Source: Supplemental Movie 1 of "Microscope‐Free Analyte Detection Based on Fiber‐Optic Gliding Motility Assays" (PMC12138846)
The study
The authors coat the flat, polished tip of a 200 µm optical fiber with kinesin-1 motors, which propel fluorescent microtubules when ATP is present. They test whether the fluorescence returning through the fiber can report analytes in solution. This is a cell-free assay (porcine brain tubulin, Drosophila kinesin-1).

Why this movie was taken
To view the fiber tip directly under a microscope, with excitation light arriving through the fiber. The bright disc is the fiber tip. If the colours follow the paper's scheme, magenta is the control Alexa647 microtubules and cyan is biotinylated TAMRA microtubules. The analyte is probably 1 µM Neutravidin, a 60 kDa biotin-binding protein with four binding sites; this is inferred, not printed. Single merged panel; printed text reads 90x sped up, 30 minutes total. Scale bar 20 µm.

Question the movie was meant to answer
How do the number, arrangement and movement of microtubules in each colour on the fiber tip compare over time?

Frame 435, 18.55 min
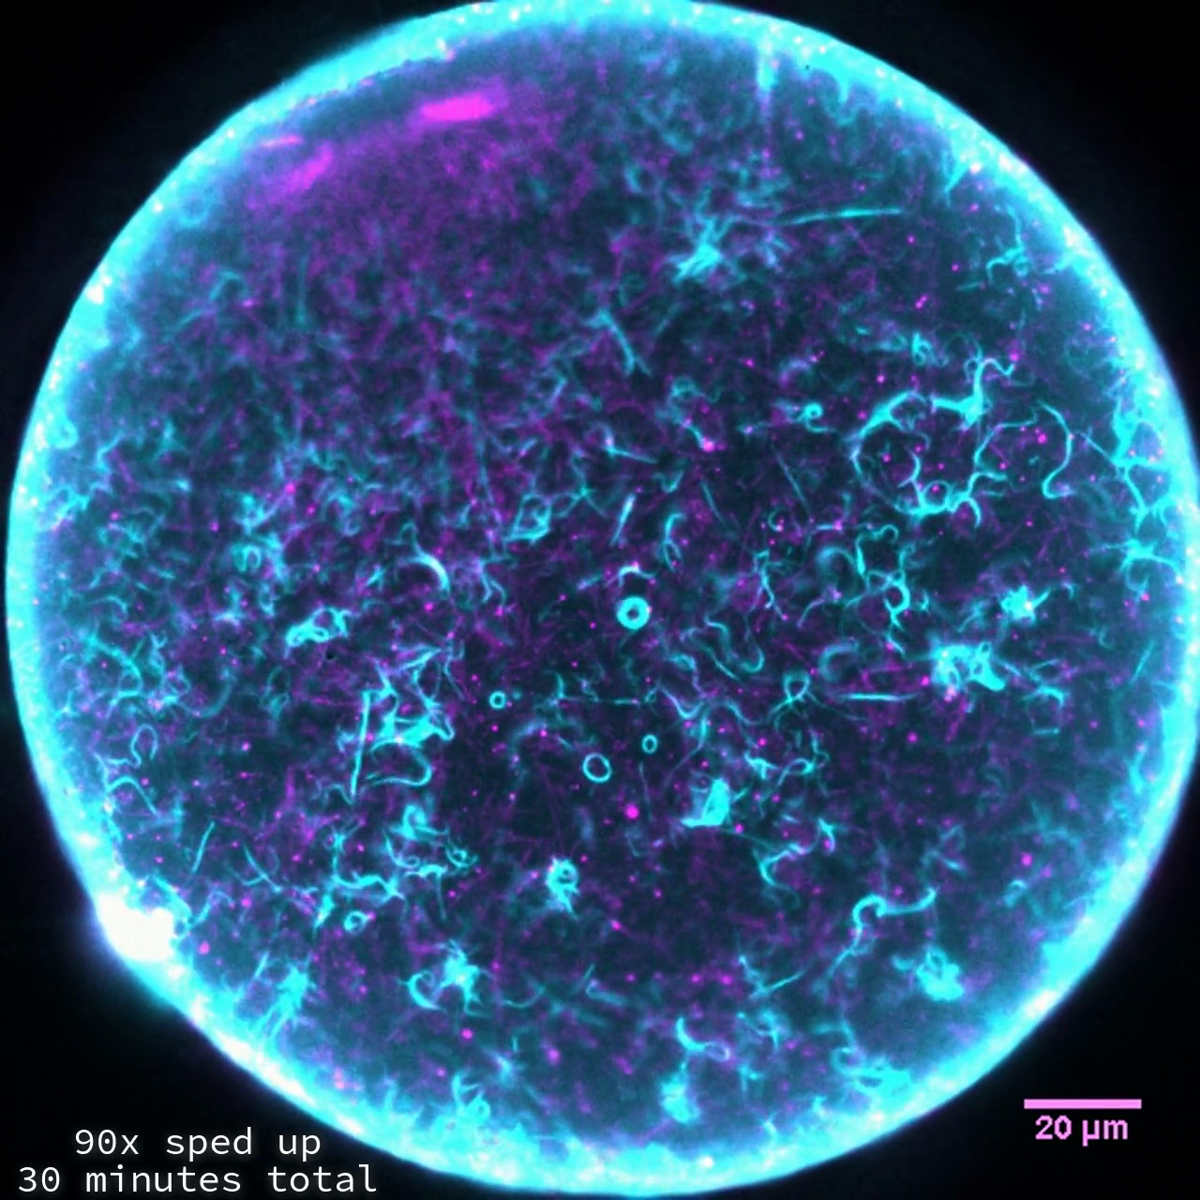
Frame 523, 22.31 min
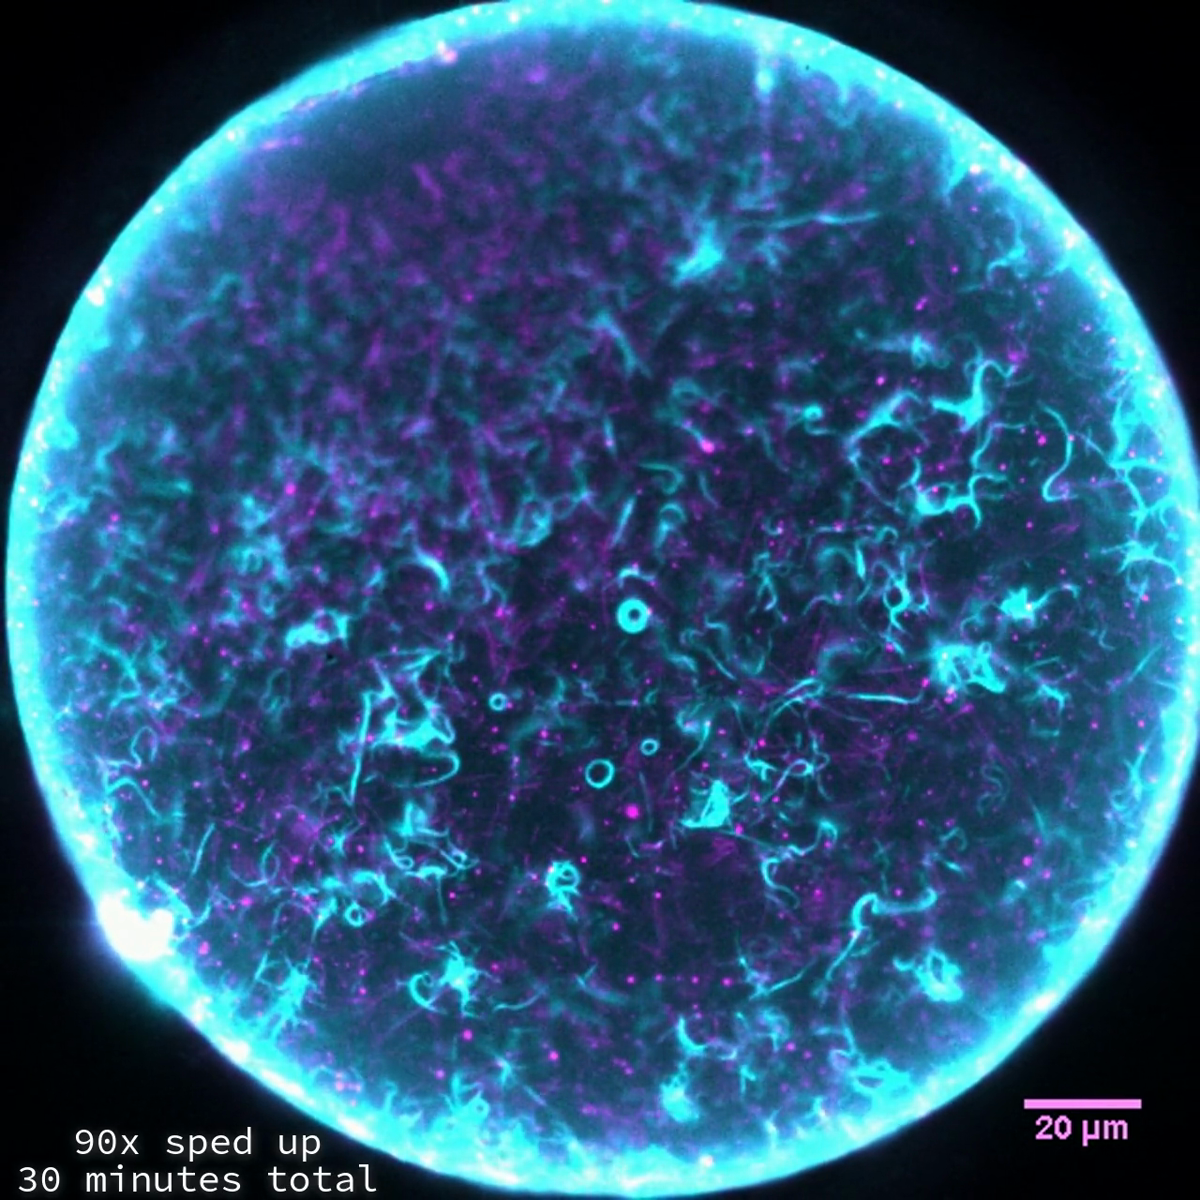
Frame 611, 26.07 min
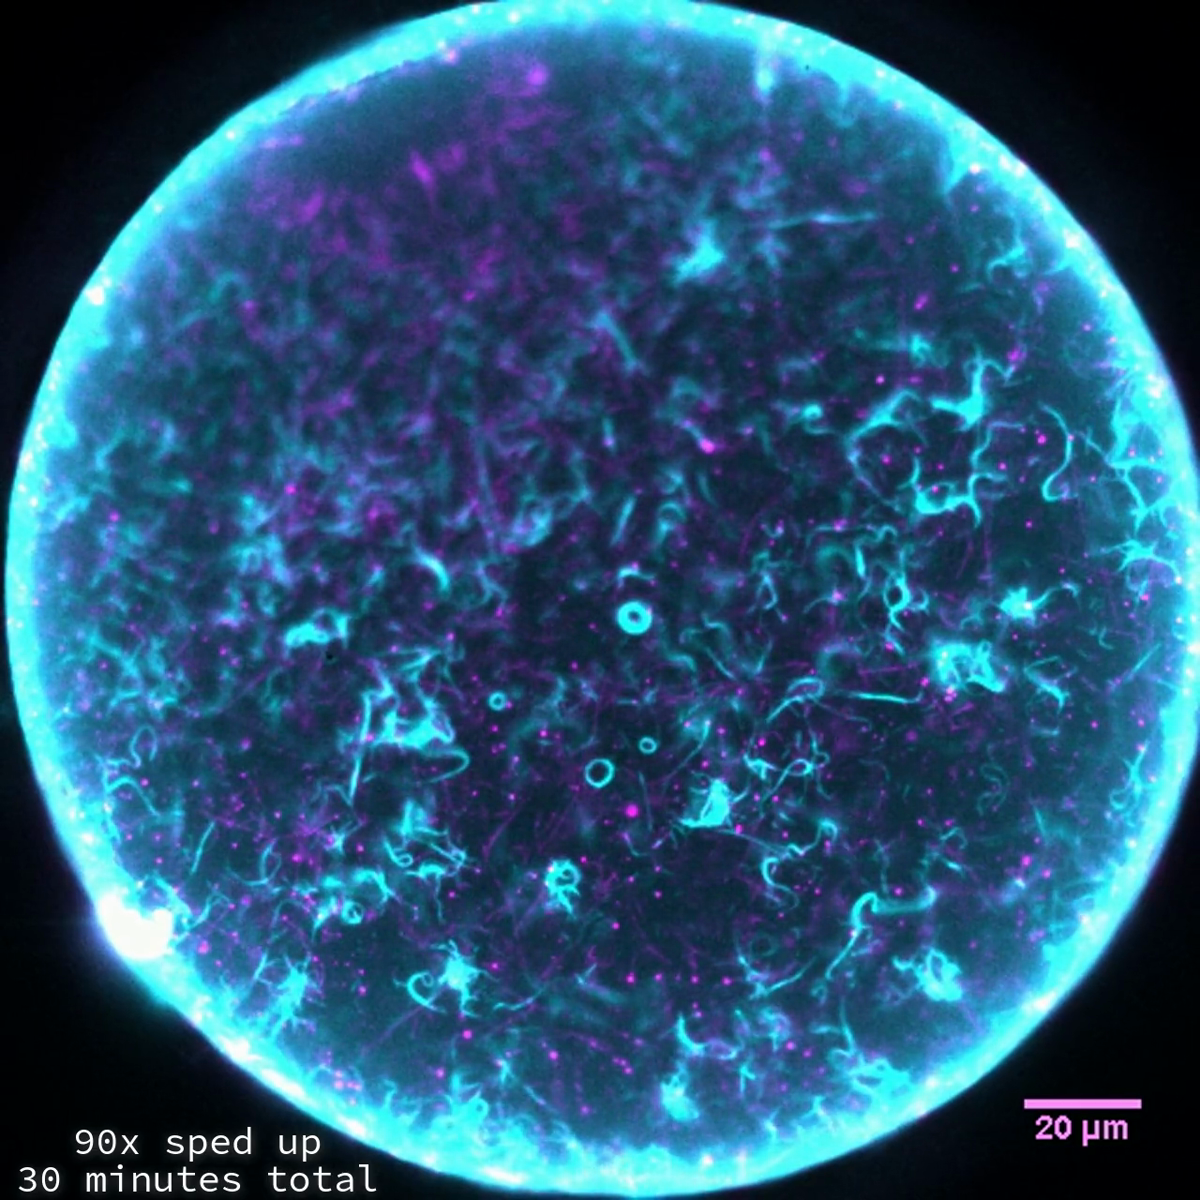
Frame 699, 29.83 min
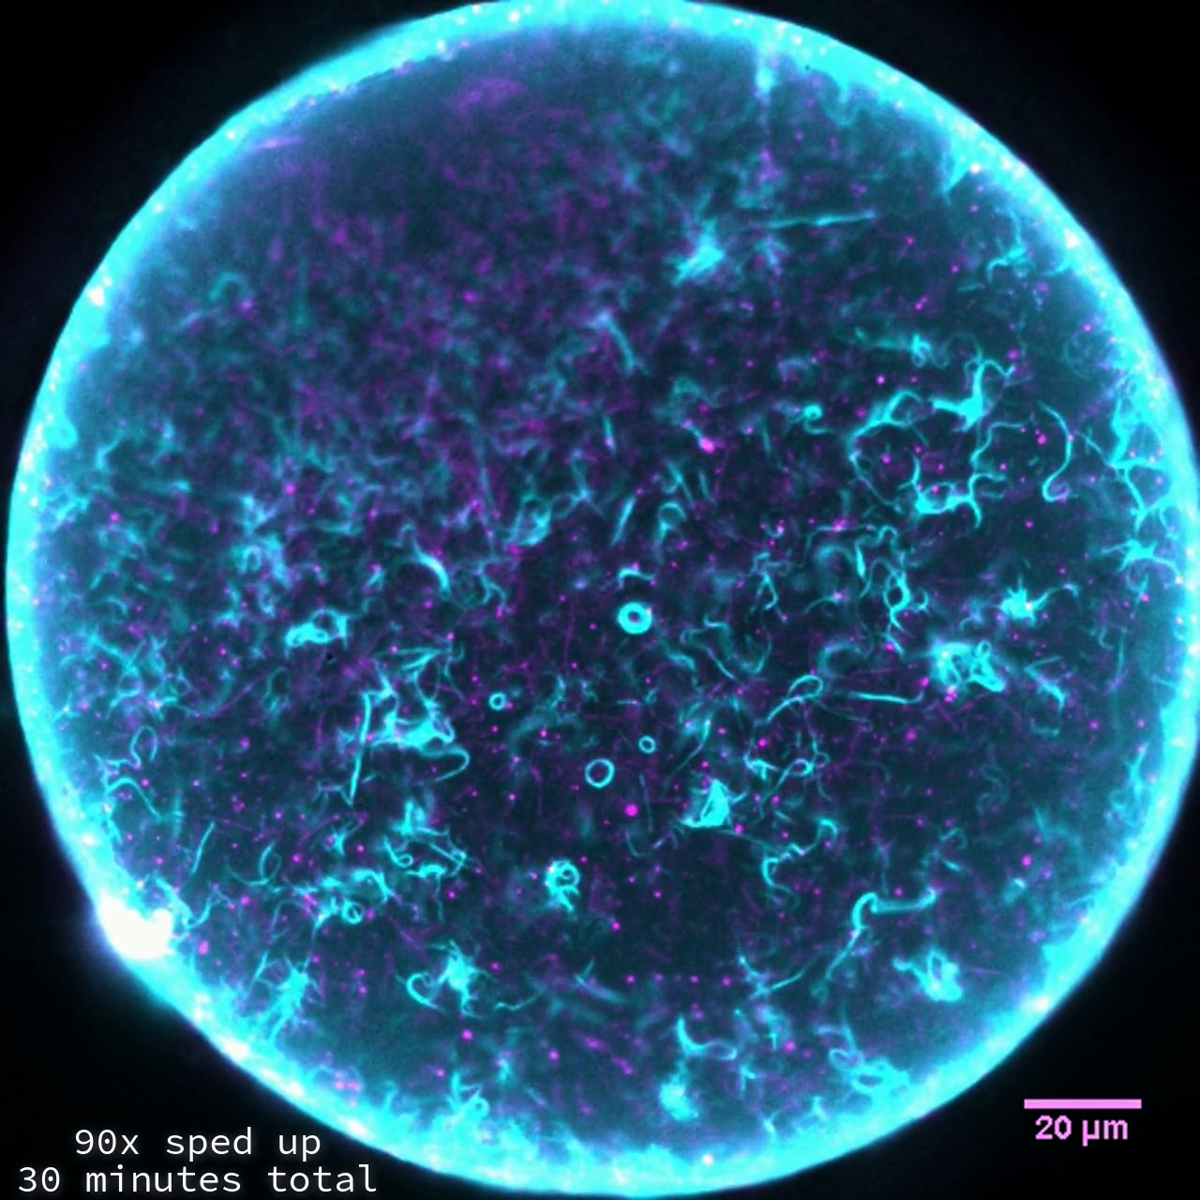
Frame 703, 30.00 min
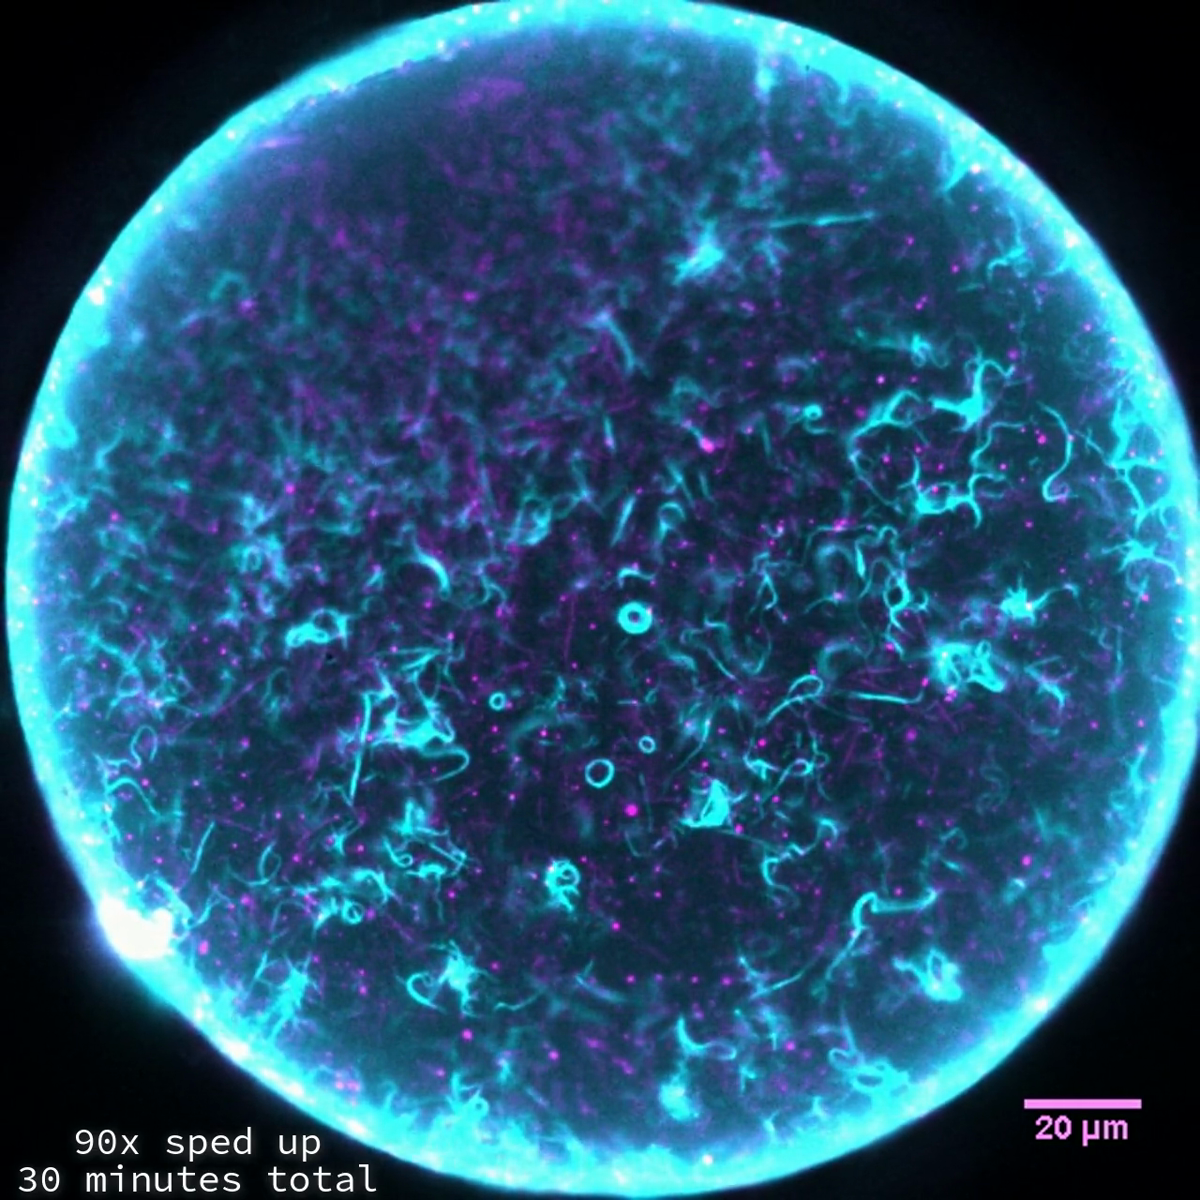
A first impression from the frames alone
The Alexa647 pile-up seems to go through more than one round of growth and collapse, changing from teeth to an edge-parallel bar. Frames: a comb of Alexa647 tufts, roughly perpendicular to the patch border, is sharp at 17.1-18.0 min. At 18.55 min it is replaced by short bright bars along the border plus haze, and this fades by about 20 min. Weaker tufts return at about 24-27.4 min, and by 28.25 min they are again replaced by a diffuse streak along the border. The fiber shift at 14.36 min also blurred the comb, which was sharp again by 17-18 min. The notes treat the later fading as simple dispersal; the repeated teeth-to-bar sequence is not explained. Inference: the patch may be a chip or recess in the polished glass. Motors would push control filaments over its lip until they hang by their trailing parts, and a loaded fringe would then fold over or peel off. That would be a loading-and-avalanche process driven by gliding. The second round is faint, and focus in this region is unstable.

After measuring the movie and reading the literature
Microtubule jam collapses when the fiber tip moves
Control microtubules pile up like comb teeth around a bare patch at the edge of the fiber tip, and all three clear collapses of this pile came with a small movement of the tip, so a mounting disturbance is a more likely cause than a jam giving way under its own load.

What cannot be tested comes first: there is no z-stack, gap measurement or deliberate push, so the cause below is inferred from timing in two movies.

The first reader saw a real thing. Alexa647 control microtubules collect along the inner border of a dark patch near the edge of the fiber tip, as tufts pointing across the border. The pile grows for 14 minutes while nearby surface loses filaments, so gliding feeds it. TAMRA filaments take little part.

The pile is lost in stages. At 14.3 min the tufts blur between two decoded frames, without losing total intensity. From about 18 min the middle empties, filaments enter the dark patch, and what remains gathers into an edge-parallel bar that fades by 20 min. Weaker tufts regrow and dissolve from 27.3 min into a faint streak. Nearby TAMRA structures stay equally sharp through the first two collapses, so these are not focus changes.

The proposed avalanche is poorly supported. I tracked the tip from TAMRA structures away from the patch. All three clear collapses fall in episodes of tip motion, and border change follows step size (log correlation 0.75; best circular shift 0.20). The link is not perfect. One of five motion episodes, a 4.4 px move at frames 53-57, caused no collapse, and neither did a 1 px step in the other movie. At 18 min the first border change came with a step no larger than noise, two intervals before the clear one. Lateral motion is therefore a marker of disturbance; the effective part may be vertical.

A permanent chip is disfavoured. The patch shrank abruptly, vanished and came back. The other, single-colour movie shows a similar patch and comb elsewhere on the rim; after a 5 px jump, filaments fill the patch and remain there. So the second filament type is not needed.

The simplest reading is mechanical. The tip faces a coverslip in the TipCell. If slightly tilted, one side nearly touches the glass and filaments stall there with motors still pushing, as single filaments do when pinned (PMC9719553). When the tip shifts, the gap opens and the jam spills. Focus tilt points at the patch before refocus in the main movie, weakly in the other, and not afterwards. A bubble or flow pulse is not excluded.

The source text, Figures 1-4 and the supplement's text do not mention the patch. The lesson is practical: mounting can hold and release filaments near the rim. It is most likely a chamber artefact, not a new collective behaviour.

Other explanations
1. Spontaneous loading and avalanche (about 5%). For: the comb loads for 14 min; at 18 min the first change slightly precedes the clear tip step; not every step collapses the comb. Against: 3 of 3 clear collapses lie in motion episodes and the comb persists between them; the much weaker second comb collapses too, so no fixed threshold.
2. Pure defocus (about 5%). For: refocus steps near frames 71 and 621 change sharpness everywhere. Against: TAMRA beside the comb stays sharp through collapses 1 and 2, and filaments enter the patch. In the other movie focus and jump are mixed.
3. Permanent chip, recess or motor-free spot (about 5%). Against: filaments later occupy the same region in the other movie; in the main movie the dark area falls to 0 and re-forms. In the main movie active gliding inside the former patch was not demonstrated.
4. Trapped bubble displaced by jolts (about 15%). For: an excluded patch that shrinks slowly, 788 to 429 um2. Against: smooth TAMRA background without a refraction ring, and the patch returns.
5. Flow pulse from tip motion (about 10% as main cause): explains haze and parallel sweep, not the bare patch.

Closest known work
Nearest opened paper: PMC9719553: gliding microtubules whose leading tips are pinned at obstacles buckle, fishtail or spiral and break. Same: blocked leading end while motors push. Differs: single filaments at point obstacles; no collective comb and no release by tip movement.
PMC12138846 (source, opened): same movies; gliding off the rim, no patch or jam.
PMC13159159 (opening only): kinesin-driven buckling. PMC9095588 (opening only): actin gliding forming polar structures in vesicles.
Left as new: only the description of a comb-like jam held at a patch on a fiber tip and lost around tip movements (2 movies), most likely a mounting effect. Searches gave nothing closer; older guiding-wall work was not tested.

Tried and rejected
A first dark-patch measure tied to the falling surround saturated; a fixed threshold replaced it, and late areas also include general dimming. Whole-image differences could not separate motion from gliding. A bounding-box tip tracker failed in the other movie. Fixed-frame patch intensity there mixes patch filling with the 5 px shift, so rim-registered values are used. The focus-tilt test supports contact only in part. The reverse test, whether every motion causes collapse, came out negative for 1 of 5 main episodes and for a 1 px step in the other movie. Not testable here: z-position of the teeth, gap height, polarity of stalled filaments, and whether the bar is one bundle.

